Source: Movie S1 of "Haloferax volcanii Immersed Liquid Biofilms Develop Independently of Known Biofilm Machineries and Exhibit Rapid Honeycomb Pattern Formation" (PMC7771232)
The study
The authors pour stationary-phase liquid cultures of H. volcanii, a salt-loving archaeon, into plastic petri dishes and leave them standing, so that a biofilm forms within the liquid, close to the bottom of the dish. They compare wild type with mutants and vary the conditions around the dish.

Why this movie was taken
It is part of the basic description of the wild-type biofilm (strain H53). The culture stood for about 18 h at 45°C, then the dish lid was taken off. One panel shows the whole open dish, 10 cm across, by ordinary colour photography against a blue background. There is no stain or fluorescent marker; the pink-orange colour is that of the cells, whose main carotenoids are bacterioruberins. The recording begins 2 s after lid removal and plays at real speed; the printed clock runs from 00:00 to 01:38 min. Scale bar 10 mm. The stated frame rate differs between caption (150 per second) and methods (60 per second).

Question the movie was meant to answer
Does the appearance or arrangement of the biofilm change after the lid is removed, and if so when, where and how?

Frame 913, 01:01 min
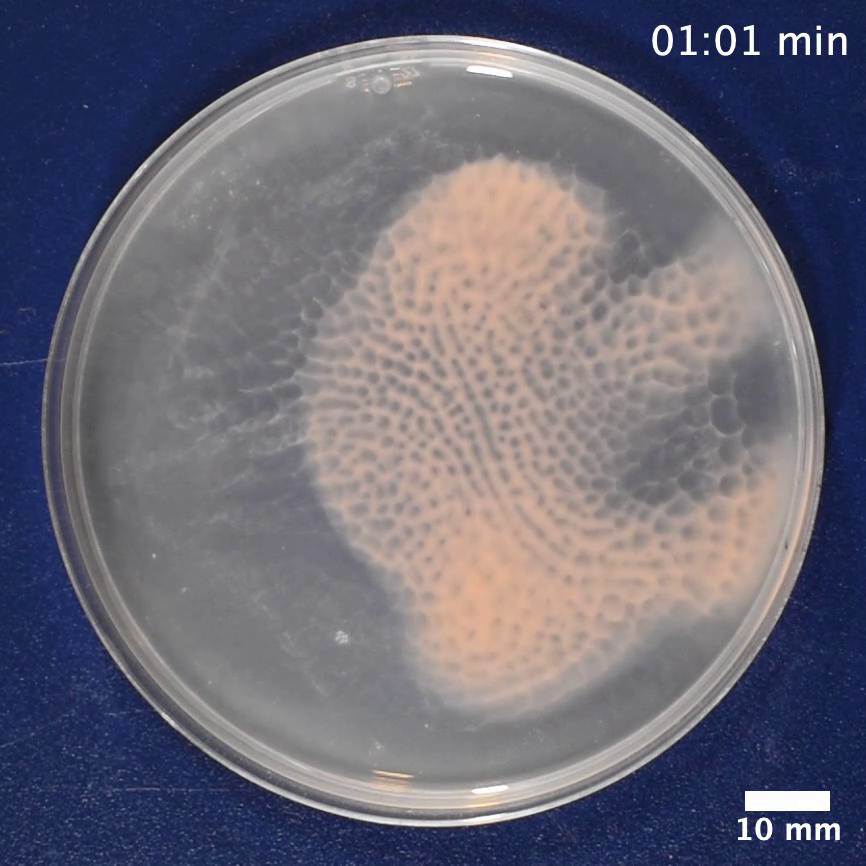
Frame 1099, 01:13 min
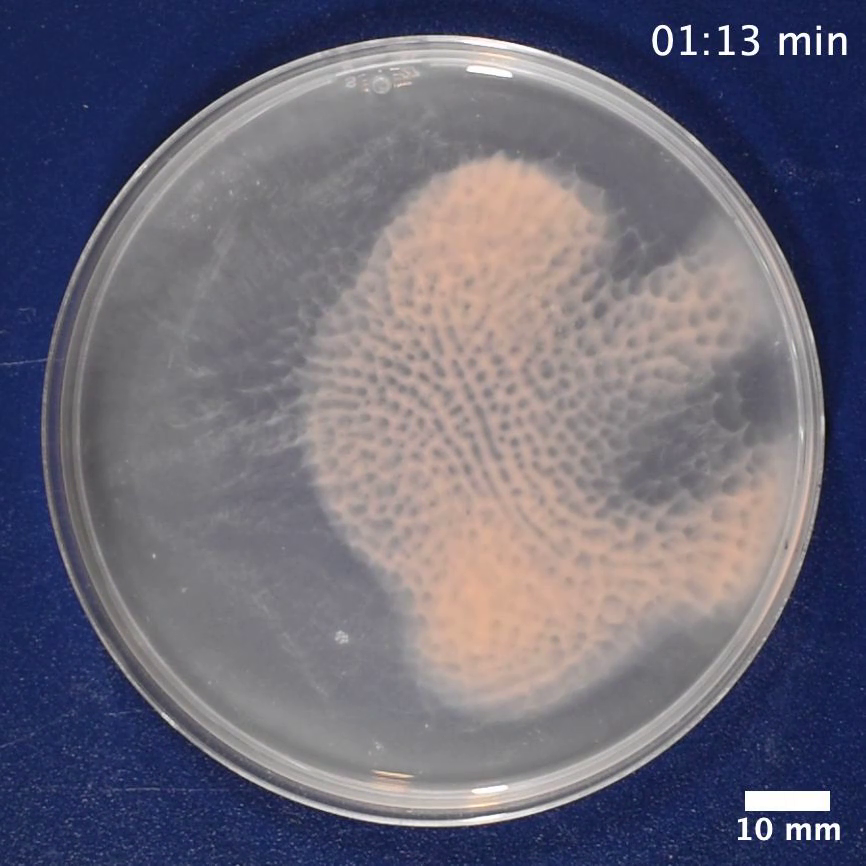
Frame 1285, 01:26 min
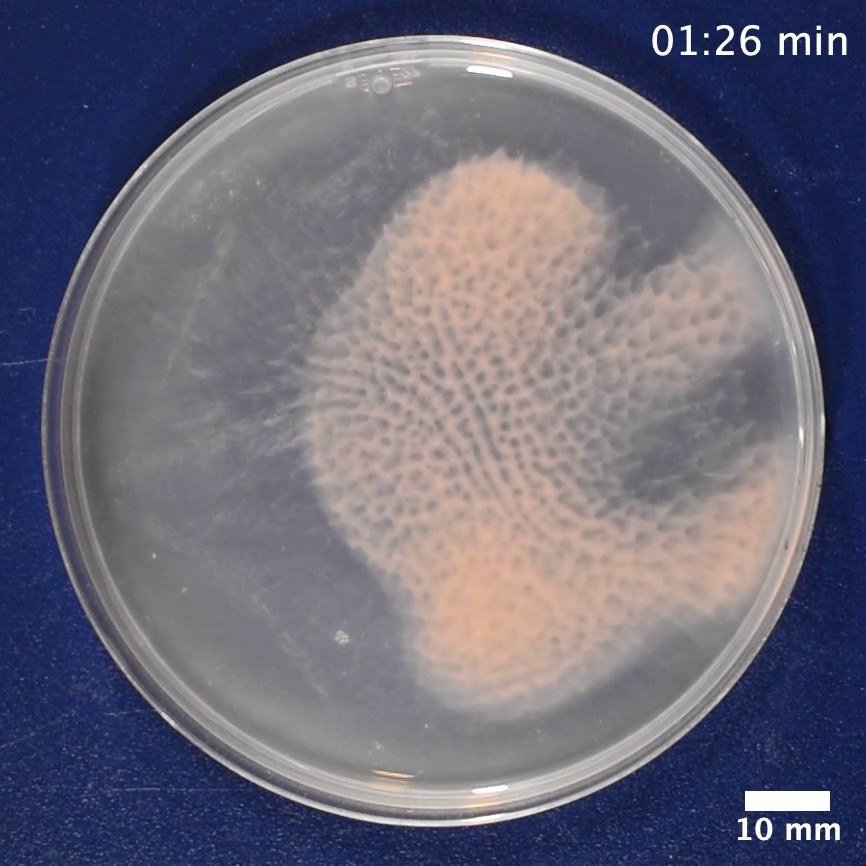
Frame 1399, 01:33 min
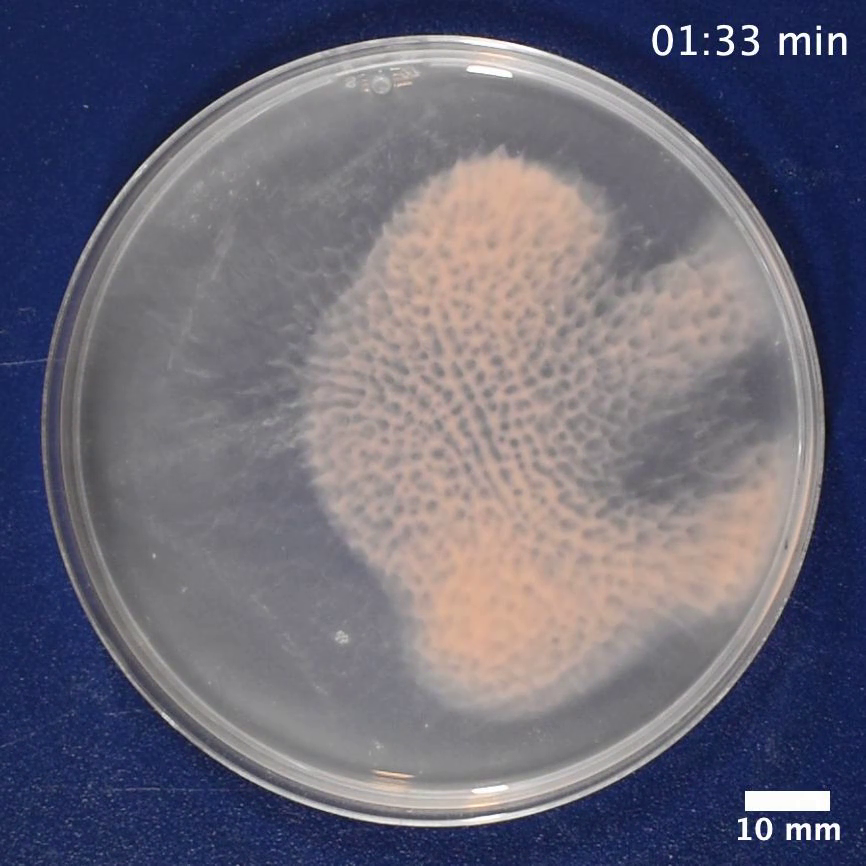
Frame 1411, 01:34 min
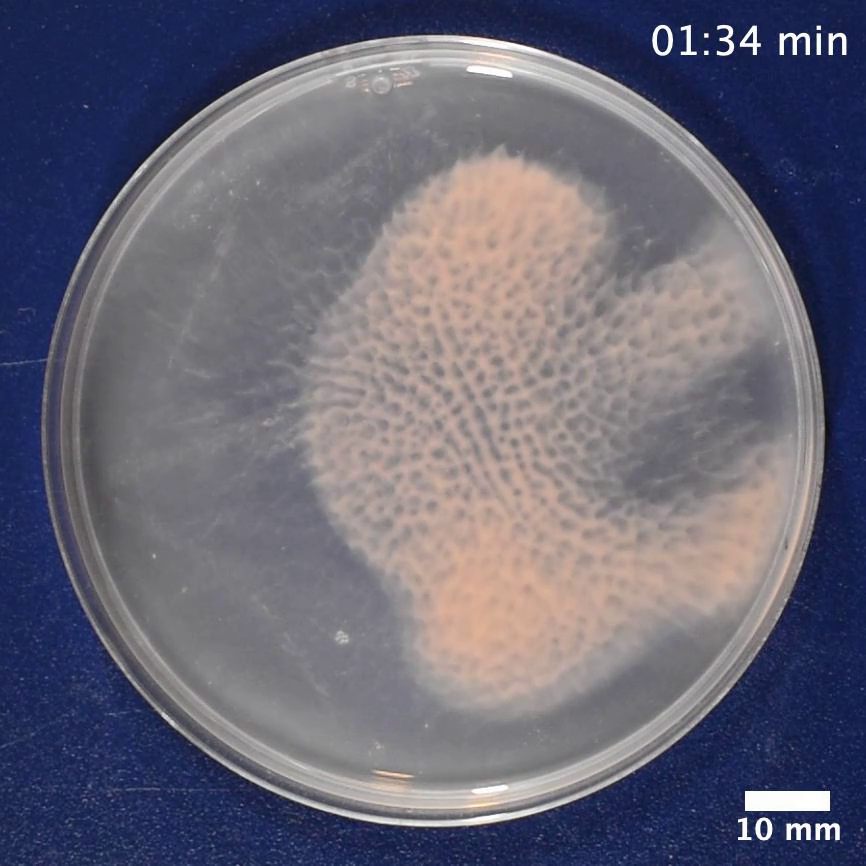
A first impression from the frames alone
The late loss of honeycomb may be partly a viewing effect of cells rising in curtains, not true refilling. Seen: from about 00:50-01:00 the fringes, rim points and smeared walls point away from a region in or near the central veil, close to the dish centre. The furrows that stay crisp longest lie in that same region. Known: a camera above the dish sees an upright sheet end-on near its axis and displaces it radially elsewhere, more so farther out. Inference: cells may be standing up as walls or curtains everywhere. They would look like intact furrows under the camera and like refilled clearings farther out. The earlier reading that veil circulation survives while the lobes are remixed could then be largely geometric. The weak fringing of the lobe away from the hook, at a broadly similar distance from the centre, does not fit a purely geometric effect, so real differences in lifting or outward flow may also be present.

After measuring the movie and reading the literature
Biofilm wall tops drift outward; mostly not illusion
As the honeycomb in this archaeal biofilm fades, some of its cell walls travel outward by millimetres, too far to be a camera-angle effect, though about half of the tracked outer walls moved so little that perspective cannot be excluded for them.

First, what is missing: nobody moved the camera or looked from the side, so the height of the cells is never seen. What can be tested is whether perspective is big enough.

After the lid comes off, the biofilm forms a honeycomb, which later blurs. The first reader noticed fringes pointing away from the dish middle and suspected a camera effect of upright curtains of cells. The fringes are there: ridge alignment with the radius rises from -0.17 to +0.19 between 40 and 90 s, and from -0.60 to +0.40 in Movie S2. The picture is steady until at least frame 1285.

The camera stood about 18 cm or more away and the liquid was about 3.5 mm deep, so rising cells could appear to shift by 0.4-0.6 mm in the outer dish. Even with a looser limit, 114 of 328 outer tracks in the main movie go farther outward, and 10 inward; beyond 1 mm it is 51 against 4, where the inner control gives 8 and 3 of 346. But 163 of 328 stay within the limit, so for about half of the tracks perspective is not excluded. On two of 18 rays viewed by hand, a wall divides into a still line and a branch that leaves at about 0.08 mm/s.

In Movie S2 some material comes back. In a left sector near the wall, 8 of 26 tracks go inward by over 1.5 mm and 1 outward; in the rest of that ring 1 of 156 goes inward. Rising cells cannot look like that. The sector was picked after seeing it, and whole-ring inward counts do not beat the control.

The origin of the fringes is weaker evidence. In Movie S2 it lies nearer the dish centre at 110 and 140 s, but nearer the camera point at 80 s; in the main movie the two are barely separable. The crisp centre does not repeat in Movie S2, and cell load predicts pattern loss at least as well as position.

So the camera effect is not the main cause of the large movements. What survives is a caution: from above, tops drawn across a clearing can look like refilling. Foot and top, one overturning flow, and evaporation as its driver are inferences; the paper's humidity result and its motility mutants fit them but do not test them.

The source already reports outward and upward movement and defines dispersal by it. New here are only the size limit, the speeds and one sector of inward travel, from two dishes.

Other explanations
1. Perspective on upright curtains (first reader). For: fringes radial; 163 of 328 outer tracks lie within the looser cap; S2 fringe origin near the camera point at 80 s. Against: 51 tracks beyond 1 mm outward against 4 inward; inward sector. As main cause: about 5%; as a contribution of up to about 0.5 mm: likely.
2. Refilling by bottom cells without lifting. For: dense lobes lose pattern most. Against: two rays with a still line and a departing branch. As whole story: about 6%; as a contribution in dense lobes: cannot tell.
3. Overlay: sheared tops seen across clearings look like refilling. The surviving part of the first reader's idea. About 60% in sparse zones; untested in dense lobes.
4. Cell load rather than position sets pattern loss. For: persistence against density -0.50, against camera-axis distance -0.02, inside 31 mm of the main movie. Against: in dense biofilm alone camera-axis distance also matters (-0.50) and dish radius more so (-0.58). Both probably act.
5. Active swimming. Against: archaella, pilus and chemotaxis mutants form honeycombs (Fig S2) and disperse on a similar schedule (Fig S1D). About 2%.

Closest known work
PMC7771232 (opened): same movies; reports outward and upward movement. Left as new: a size limit for perspective, speeds, and inward travel in one sector of Movie S2.
PMC12806025 (opened, passages): plume lattice of swimming Bacillus subtilis; says evaporation-induced flows in open chambers may disrupt patterns and presumably give curtain-like chains. Same idea; differs in motile cells and a sub-millimetre chamber.
PMC4180959 (opened, passages): H. volcanii static biofilms with wave-like 'social motility' filmed at 1 min to 3 h intervals; no lid-removal honeycomb or radial fringes in the passages read.
PMC11831166 and PMC8068913 (openings of abstracts only): convection cells in evaporating films, no microbes.

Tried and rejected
Dense optical flow underestimates speed over a static layer. Main-movie ridge origin runs outside the dish; Movie S2 patch-motion origin is unusable because directions overlap.
Automatic slope search: main 246 outward, 84 inward (22-40 mm, 50-92 s); Movie S2 mixed in the outer ring, and a fixed velocity was always returned, so weak.
Whole-ring tracking in Movie S2 (60-112 s): beyond 1 mm 27 outward, 22 inward of 332; its inner control gave 2 outward and 14 inward of 276, so whole-ring inward counts are no better than control and only the left sector is kept. Starting the main tracks at 50 s weakens the result to 84 outward, 16 inward of 315. Near the centre the cap is almost zero, so 47 outward and 78 inward control tracks exceed it; only the 1 mm count is a fair control.
Of 8 hand-seeded ridge traces, three in Movie S2 (180, 200, 215) jumped tracks and are dropped; the 190 trace (7.6 mm inward) also has small jumps early on, so the sector count is preferred. Checks returned nothing. The '25 mm' bar in Movie S2's zoom cannot be right and was not used.

